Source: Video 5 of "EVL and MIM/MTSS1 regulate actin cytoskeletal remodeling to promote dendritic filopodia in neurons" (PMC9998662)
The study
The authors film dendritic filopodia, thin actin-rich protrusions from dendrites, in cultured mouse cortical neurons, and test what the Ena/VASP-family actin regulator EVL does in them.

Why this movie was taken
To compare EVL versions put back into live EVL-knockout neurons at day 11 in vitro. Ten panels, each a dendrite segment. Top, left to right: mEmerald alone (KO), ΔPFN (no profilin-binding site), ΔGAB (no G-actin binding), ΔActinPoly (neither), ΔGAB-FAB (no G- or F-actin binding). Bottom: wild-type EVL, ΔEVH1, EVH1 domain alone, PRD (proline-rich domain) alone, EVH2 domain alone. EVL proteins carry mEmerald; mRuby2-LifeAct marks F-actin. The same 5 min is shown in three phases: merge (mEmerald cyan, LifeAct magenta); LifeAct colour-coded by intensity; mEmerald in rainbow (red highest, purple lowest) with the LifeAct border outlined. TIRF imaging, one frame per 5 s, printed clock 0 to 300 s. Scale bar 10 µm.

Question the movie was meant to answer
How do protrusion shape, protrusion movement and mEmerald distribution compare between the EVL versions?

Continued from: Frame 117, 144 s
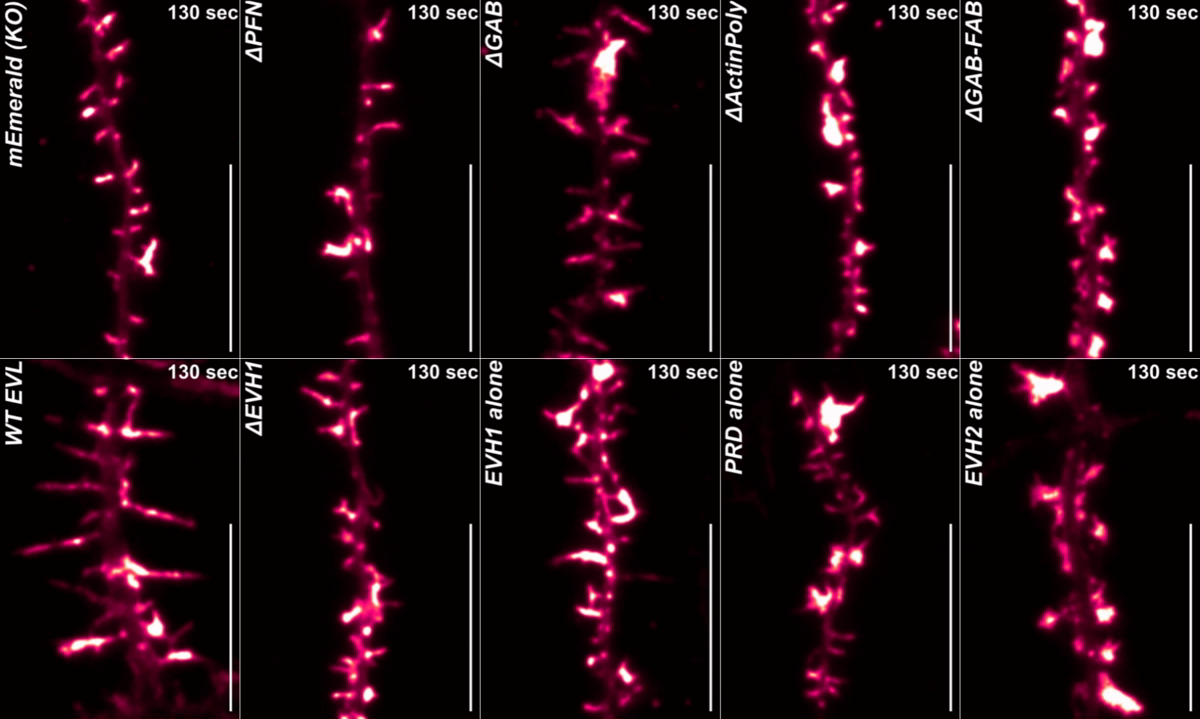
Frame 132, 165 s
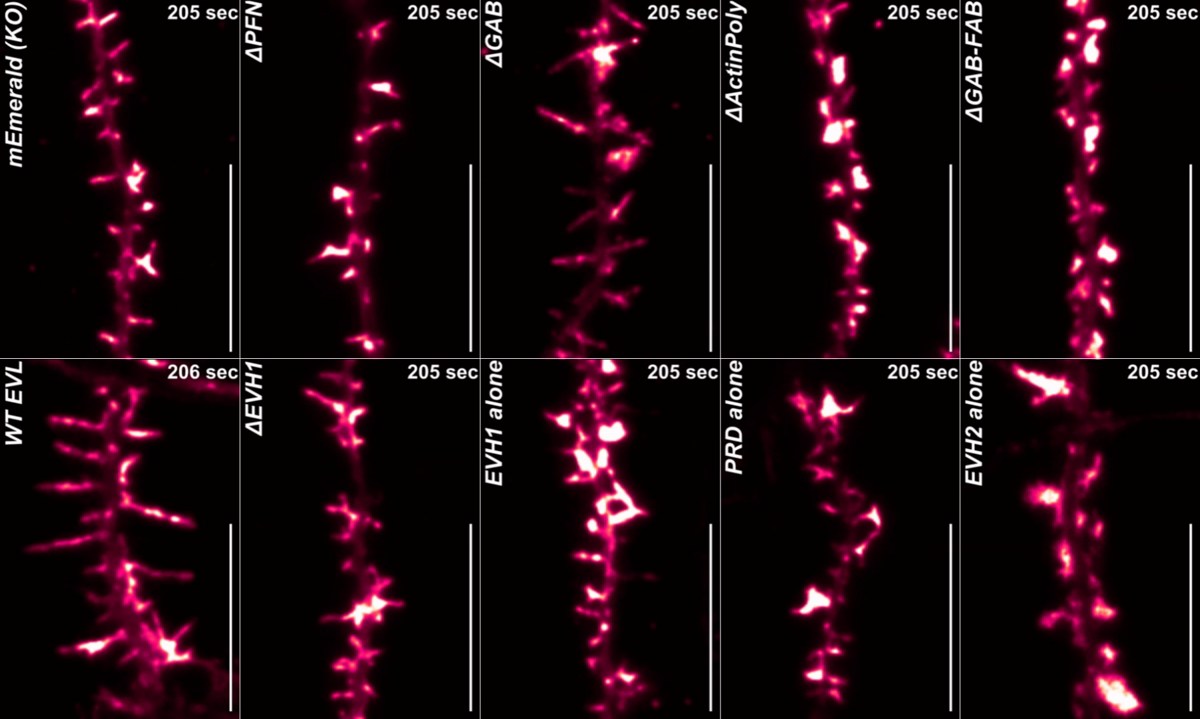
Dense actin keeps appearing and dispersing beside the shaft, and several patches dissolve into slender bundles. On the ΔGAB dendrite, the saturated upper patch is largely gone by 170 s, then a smaller one with radiating filopodia reforms by 205 s. Nearby, a filopodium shortens around 170 s and re-extends by 205 s, so ΔGAB filopodia can switch direction within a minute.

With EVH1 alone, the upper-left mass peaks by 155 s and resolves into thin protrusions by 170 s, before fresh dense patches assemble closer to the shaft. The ring narrows into a bright strand and reopens as an angular loop, while the thick spike I described shortens back to a stub, so that elongation was transient. PRD's mid-shaft patch also disappears by 170 s.

Wild-type EVL filopodia still reach far from the shaft, although a lower cluster becomes a dense base bearing several projections. Filaments gathered there are perhaps being drawn into bundles. ΔActinPoly's patches do not change together: a lower mid-shaft one enlarges several-fold from about 165 s while one farther up shrinks, and no long filopodium emerges from either, consistent with actin accumulation uncoupled from sustained elongation.

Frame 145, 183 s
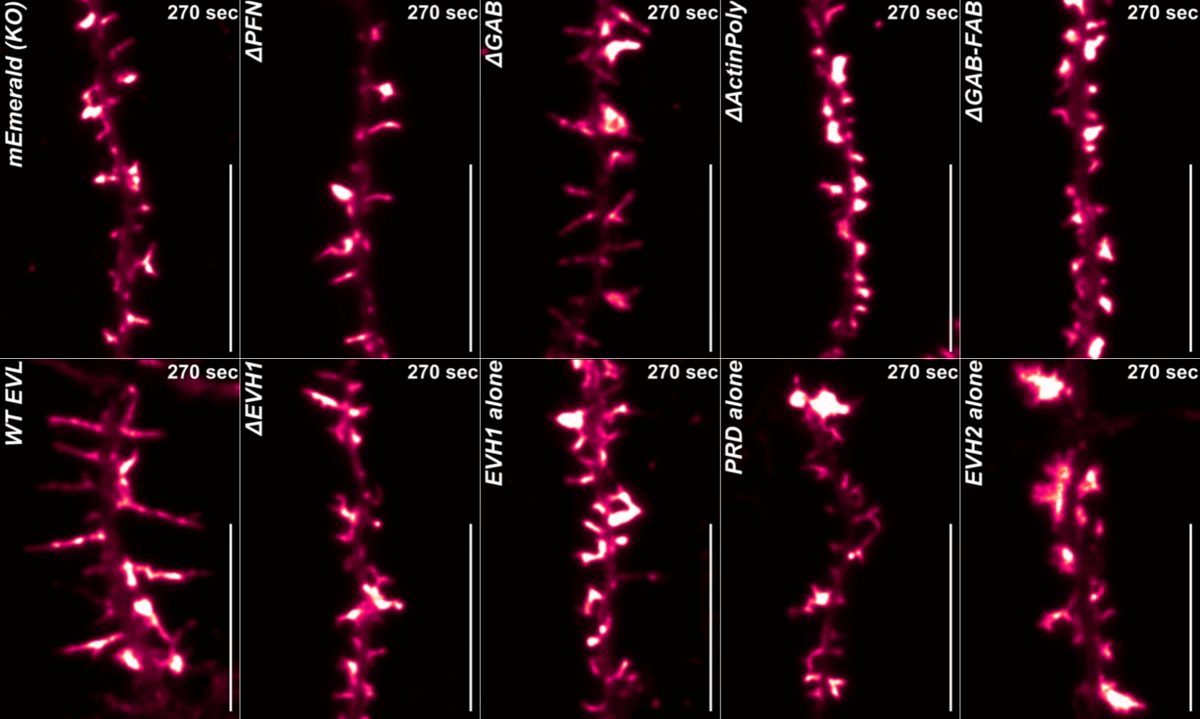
Actin assembly keeps relocating along these dendrites. EVH2's mid-shaft patch spreads into a broad dome by 250 to 260 s and fragments by 270 s, while its upper tapered spike collapses into a compact mass, so bundles formed there can be lost again. PRD's upper patch reshapes its spikes every 10 to 20 s, then condenses into a saturated two-lobed mass as its lower patch shrinks. Neighbouring patches perhaps draw on shared actin or regulators, but local signalling could also explain the shift.

ΔActinPoly's enlarged lower patch does not keep growing: it breaks into a row of small stubs, while an upper patch swells to a peak near 255 s and then shrinks, neither producing long filopodia, again separating actin accumulation from sustained elongation. ΔGAB's mid-shaft patch dwindles before a dense one assembles at a long filopodium's base by 270 s, as that filopodium shortens and dims.

Wild-type EVL filopodia stay slender, and one reaches more than 1 µm farther by 250 s. The lower dense base separates into bright foci joined by thin shafts, partly supporting my guess that filaments there feed bundles.

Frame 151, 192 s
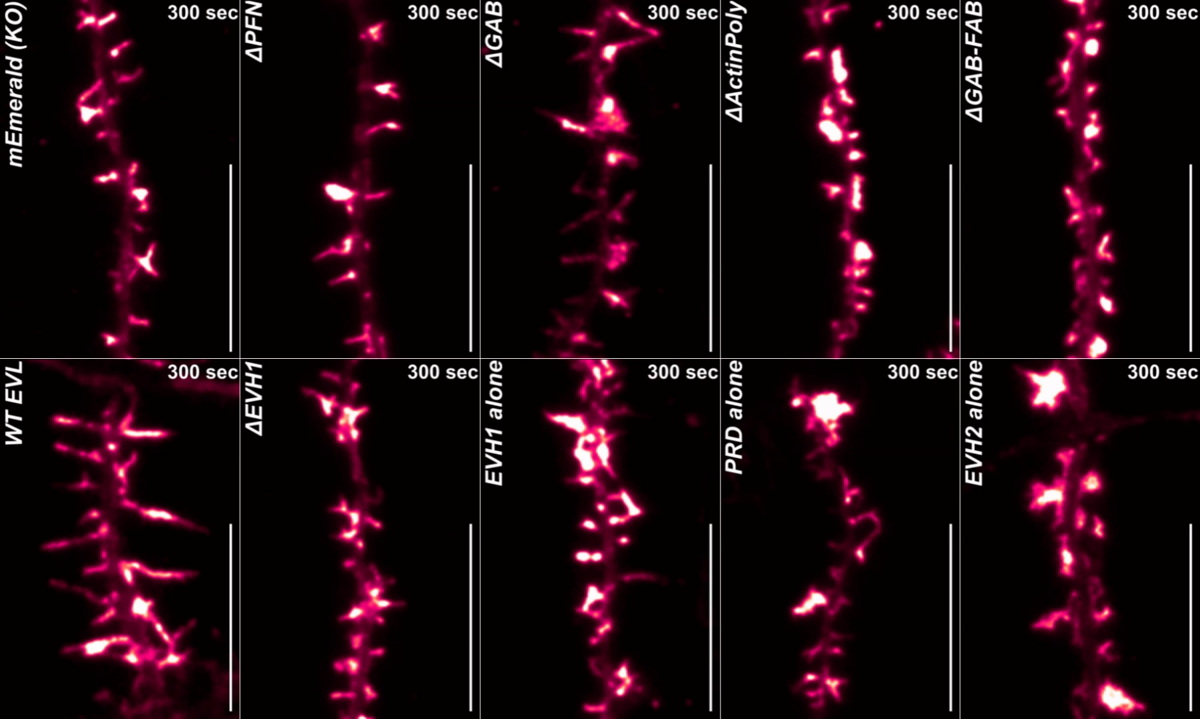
Actin networks on these dendrites are still being rebuilt as the 5 min end. With EVH1 alone, two upper protrusions curve together into a ring by 285 to 290 s, which partly fills into a dense lattice with small gaps by 300 s. The mass seen here in the merge therefore seems to start as curved bundles or ruffle edges. Meanwhile, the older loop dims and opens.

On the ΔGAB dendrite, one mid-shaft filopodium gives way to diffuse F-actin by 300 s, whereas higher up thin strands converge at a distal point with little actin between them. A fan shape can thus be either a filled network or converging bundles. EVH2's fragmented dome condenses into a compact, spiky protrusion.

PRD's lower patch enlarges while its upper mass stays saturated, weakening my shared-actin guess. ΔActinPoly stubs enlarge and merge without lengthening. Wild-type EVL filopodia stay long, and F-actin becomes denser along several shafts.

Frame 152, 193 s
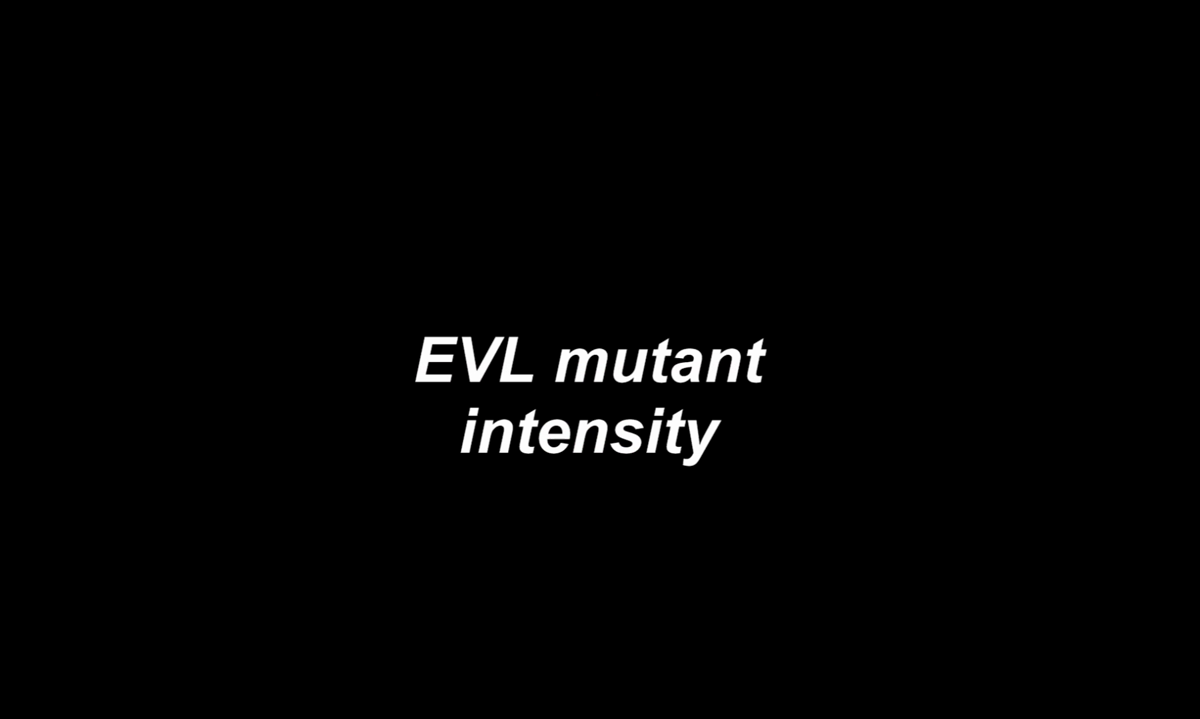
No neurons are visible here: this title card separates the LifeAct view, which ended at 300 s, from a third pass through the same 5 min showing each mEmerald-tagged protein by intensity, so it adds no new actin behaviour.

The EVL signal can now test what F-actin alone could not. If tip-localized EVL supports elongation, wild-type protein should concentrate at filopodial ends, and its rises and falls might track extension and shortening. ΔGAB and ΔPFN should confirm whether tip residence survives without each actin-supply site, and ΔActinPoly whether its tip puncta outlast those of stubby protrusions. The signal should also show whether EVH2 and PRD fill the broad patches or merely overlap them. mEmerald alone provides the volume reference, because a soluble protein also looks brighter where a protrusion is thicker or closer to the coverslip.

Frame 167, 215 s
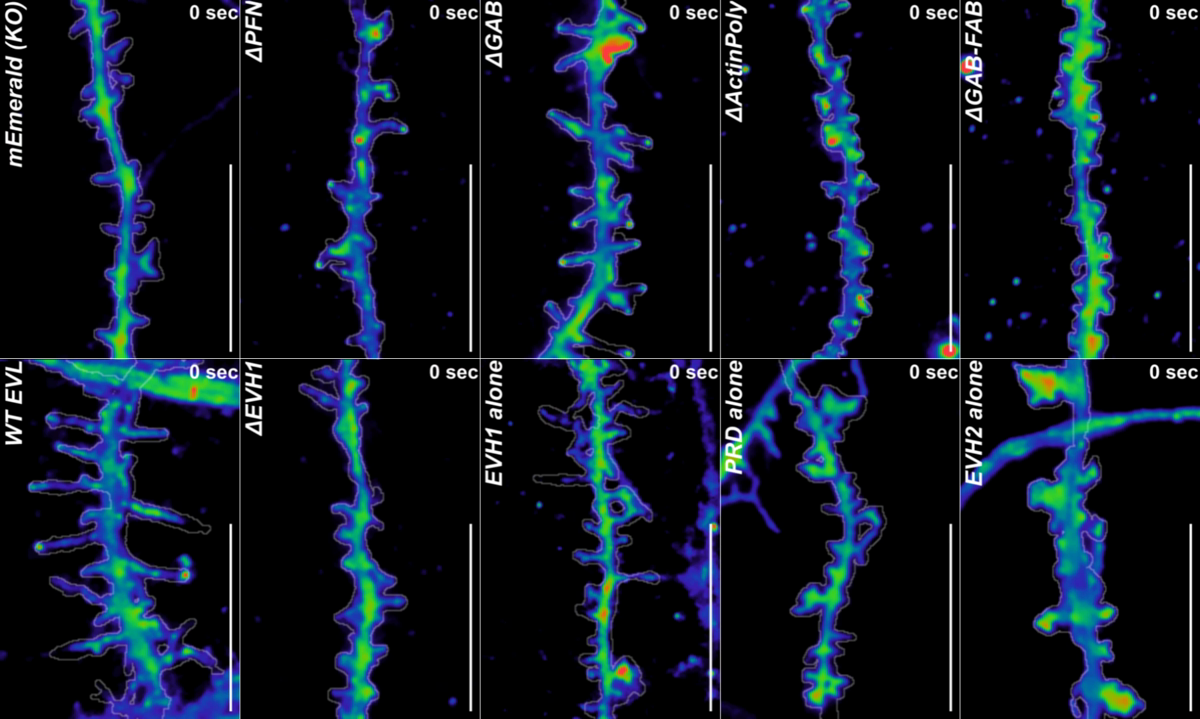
The clock is back at 0 s, so this shows where each protein sits rather than new behaviour. mEmerald alone is strongest in the shaft and fades in thin protrusions, as expected for a soluble filler. Against that reference, ΔGAB is truly tip-enriched: many thin filopodia end in a focus brighter than their own shafts. Wild-type EVL is more selective, marking a few tips while other long filopodia are dim to their ends, so length does not require high tip EVL at every moment.

ΔEVH1 stays mostly in the shaft, and EVH1 alone also fades along filopodia, leaving some distal ends nearly empty. EVH1 thus seems needed but not sufficient for tip accumulation, probably because tetramerization through EVH2 strengthens weak binding.

Several EVH2 expansions outshine the adjacent shaft, supporting F-actin binding, whereas most PRD patches roughly match it, so their overlap with LifeAct may partly reflect volume. One lower EVH1-alone clump is also bright, so its low signal in the earlier mass is not general.

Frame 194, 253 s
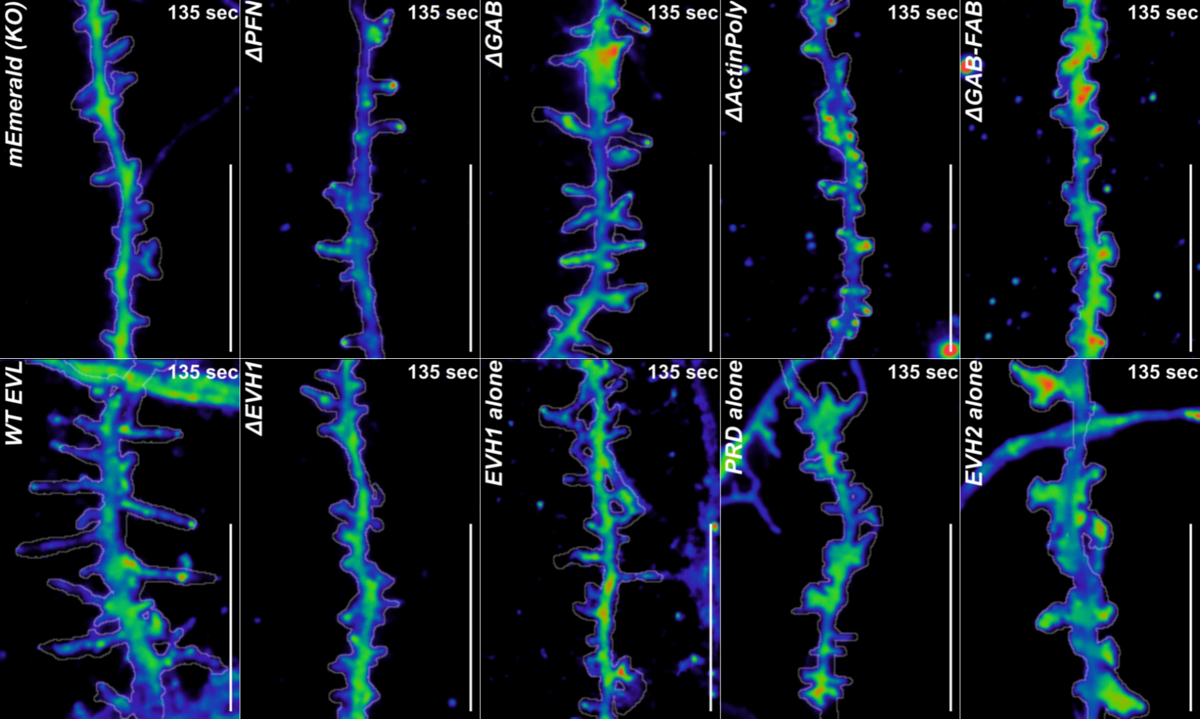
Tagged EVL is redistributing within wild-type filopodia, and its tip signal bears no single relation to growth. One filopodium lengthens by about 1.5 µm in 70 s with a bright focus carried at its advancing end for much of the way, as expected of a factor acting at barbed ends. Another gains roughly 1 µm as its tip focus fades, flares and fades again, and a third shortens by about 1 µm by 110 s as EVL builds up at its end. Little protein may suffice at some growing tips. A stationary spot touching the first filopodium contains no F-actin and never moves, so it is probably material on the coverslip rather than EVL left behind in the shaft.

ΔGAB changes place too: in one long filopodium it concentrates by 110 to 135 s behind a nearly empty distal end; elsewhere its tips stay marked. ΔPFN also still marks stub ends. ΔActinPoly forms several foci around its swollen patch by 45 s, and foci come and go on stubs.

ΔGAB-FAB marks a few stub ends; EVH1 docking probably places it there. EVH2 fills its spreading expansion by 45 s and falls as that shrinks, whereas mEmerald alone stays shaft-dominated.

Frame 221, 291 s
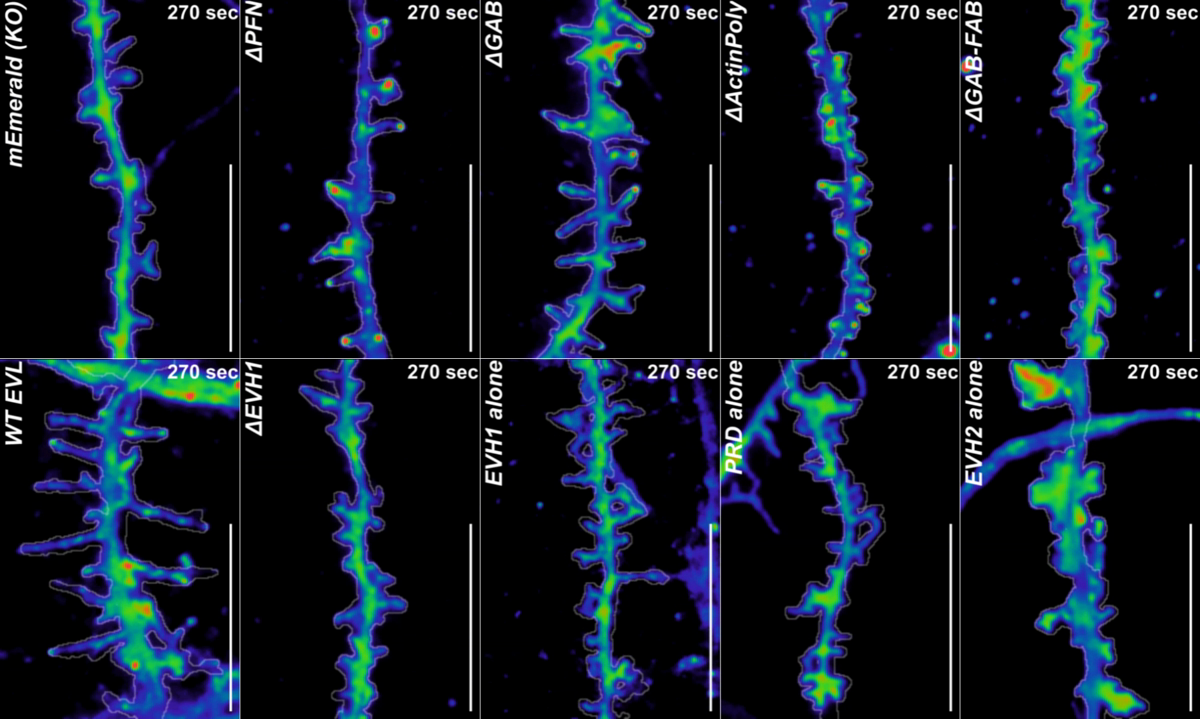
Tip occupancy keeps turning over without a fixed relation to growth. One wild-type filopodium retracts until about 195 s with a dim tip, gains a bright EVL focus as it stops, then lengthens by about 1.4 µm by 250 s, the focus riding at its end at first and fading before growth ends. EVL recruitment may thus help restart elongation there, while continued extension needs little of it. EVL meanwhile collects in foci within and beside the lower shaft. On the ΔGAB dendrite, a filopodium with a marked tip at 200 s is longer but dim-ended by 225 s, then shortens, whereas a neighbour's tip brightens by 250 s with little change in length.

ΔPFN shows the clearest build-up: after fluctuating, it concentrates at the ends of several short protrusions by 270 s. Profilin binding is thus not needed for this accumulation, and its loss perhaps leaves EVL docked where elongation is poorly fed. That cannot be the whole story, because ΔPFN also marks the end of a new filopodium that grows to roughly 1.7 µm. ΔActinPoly foci swap between stubs within 20 to 25 s, none of which become long filopodia.

EVH2 fills its spreading mid-shaft expansion, again fitting F-actin binding. EVH1 alone stays sparse in the upper actin masses but reaches about half the shaft level in the older loop, so those structures differ in content or thickness. mEmerald alone remains shaft-dominated.

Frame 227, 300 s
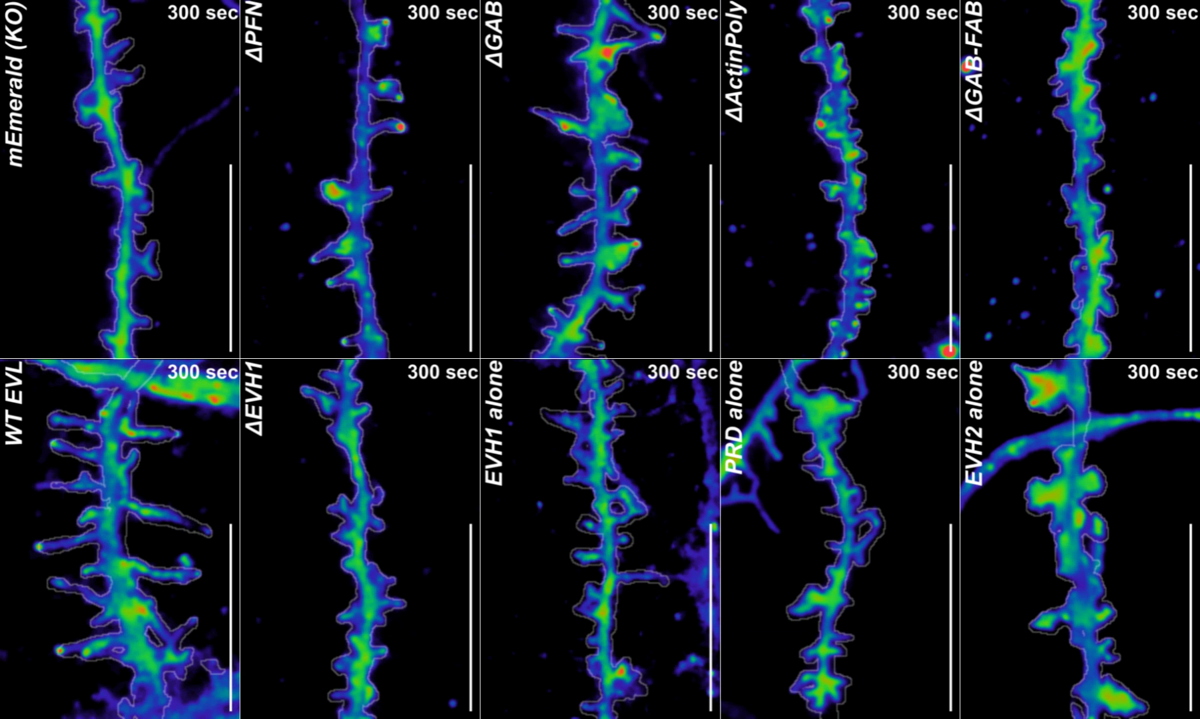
Tip occupancy and growth remain loosely related to the end. One wild-type filopodium shortens by about 0.8 µm with EVL concentrated at its end, and a lower one gains a bright tip focus without growing, while an upper neighbour extends with only moderate tip signal. EVL could thus accumulate as elongation stalls or retrograde loss wins, though 30 s cannot separate cause from consequence.

On the ΔGAB dendrite, a tip focus strengthens from 280 to 290 s before the veil opens from about 295 s. ΔGAB then also occupies the veil, probably through its intact F-actin-binding site, although added volume could contribute. Nearby, one filopodium advances beyond a focus that builds in its shaft, while a dim-ended one extends slightly to 285 s and then loses more than 1 µm.

ΔPFN's build-up is reversible and local: two upper ends dim, a third fluctuates and finishes brighter, one thick stub sprouts a short tip-marked projection by 290 s, and a side clump swells. ΔActinPoly's large 275 s focus breaks up as foci appear elsewhere. EVH1 stays sparse in its forming ring; EVH2 remains high in its condensing patch.

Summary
Dendritic filopodia form when actin filaments elongate in parallel bundles. Ena/VASP proteins are known to promote this by docking at the membrane through EVH1, recruiting profilin-actin and holding filaments through EVH2. All three phases replay the same 300 s. Wild-type EVL filopodia stayed slender and mostly long, individually extending or shortening by about 1 to 2 µm. In other dendrites, dense actin repeatedly assembled, dispersed or resolved into bundles within tens of seconds. The knockout patch was forked by 10 s, compact at 50 s and forked again by 70 to 85 s. The EVH1-alone mass merged from about 60 s and dispersed by 100 s, and a new ring formed by 285 to 290 s. EVH2's dome spread by 250 to 260 s, broke up, then condensed. ΔActinPoly accumulated dense actin without making long filopodia. ΔGAB alternated between thin filopodia and patches, and one filopodium gained a veil by 300 s. Networks and bundles thus appear to interconvert, with wild-type EVL associated with sustained bundles, although LifeAct cannot show filament architecture.

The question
The movie answers this partly. At 0 and 130 s, wild-type protrusions are longest and slender. ΔGAB keeps many thin filopodia alongside patches, and ΔPFN has fewer, mostly shorter ones, although one new filopodium grew to about 1.7 µm. Knockout, ΔActinPoly, ΔGAB-FAB and ΔEVH1 protrusions are mostly short, EVH1 alone forms loops and masses, and PRD and EVH2 form broad expansions. All segments remodel, but speeds cannot be ranked by eye. In the mEmerald view (0 and 300 s), ΔGAB and ΔPFN are clearly tip-enriched, wild-type selectively, ΔActinPoly transiently and ΔGAB-FAB occasionally. ΔEVH1 is mainly in the shaft, EVH1 alone is sparse in most protrusions, EVH2 fills patches and PRD roughly matches shaft level. With one segment each and unknown expression, these are examples.

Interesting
1. Tip EVL relates differently to growth in different wild-type filopodia. One extended about 1.5 µm in 70 s with a focus at its end for much of the way, and regained a focus at 185 to 215 s as it switched from retraction to extension; another lengthened as its focus faded and later shortened with EVL at its end. In growth-cone filopodia, Ena and VASP tip signal likewise predicts movement in some filopodia and not in neighbours (PMC5626553). I am confident in the variety but not its cause. Faster imaging, with tip-length cross-correlation and a membrane marker, would test it.

2. ΔPFN accumulated at short protrusion ends by 270 s, and some had dimmed by 300 s. EVL may stay docked where elongation is poorly fed, but a ΔPFN-marked filopodium also grew, so the site is not strictly required. The build-up is clear, the explanation a guess. FRAP of ΔPFN and wild-type EVL, matched for expression, would compare their residence times.

3. EVH1 alone formed actin rings and masses, its signal about a quarter of shaft level in the upper masses and half in the older ring. EVH1 might compete with Mena and VASP for docking partners, but the PRD dendrite also carries a lasting loop, and in this study's inhibitor movie knockout dendrites show small loops too, so the rings may simply reflect missing EVL function. There, knockout patches outlast CK-666 treatment while a wild-type growth cone loses its veil, so Arp2/3 branching may not be all that maintains them. An EVH1 mutant unable to bind ligands and Mena/VASP imaging would test the competition, and electron microscopy would show filament arrangement.

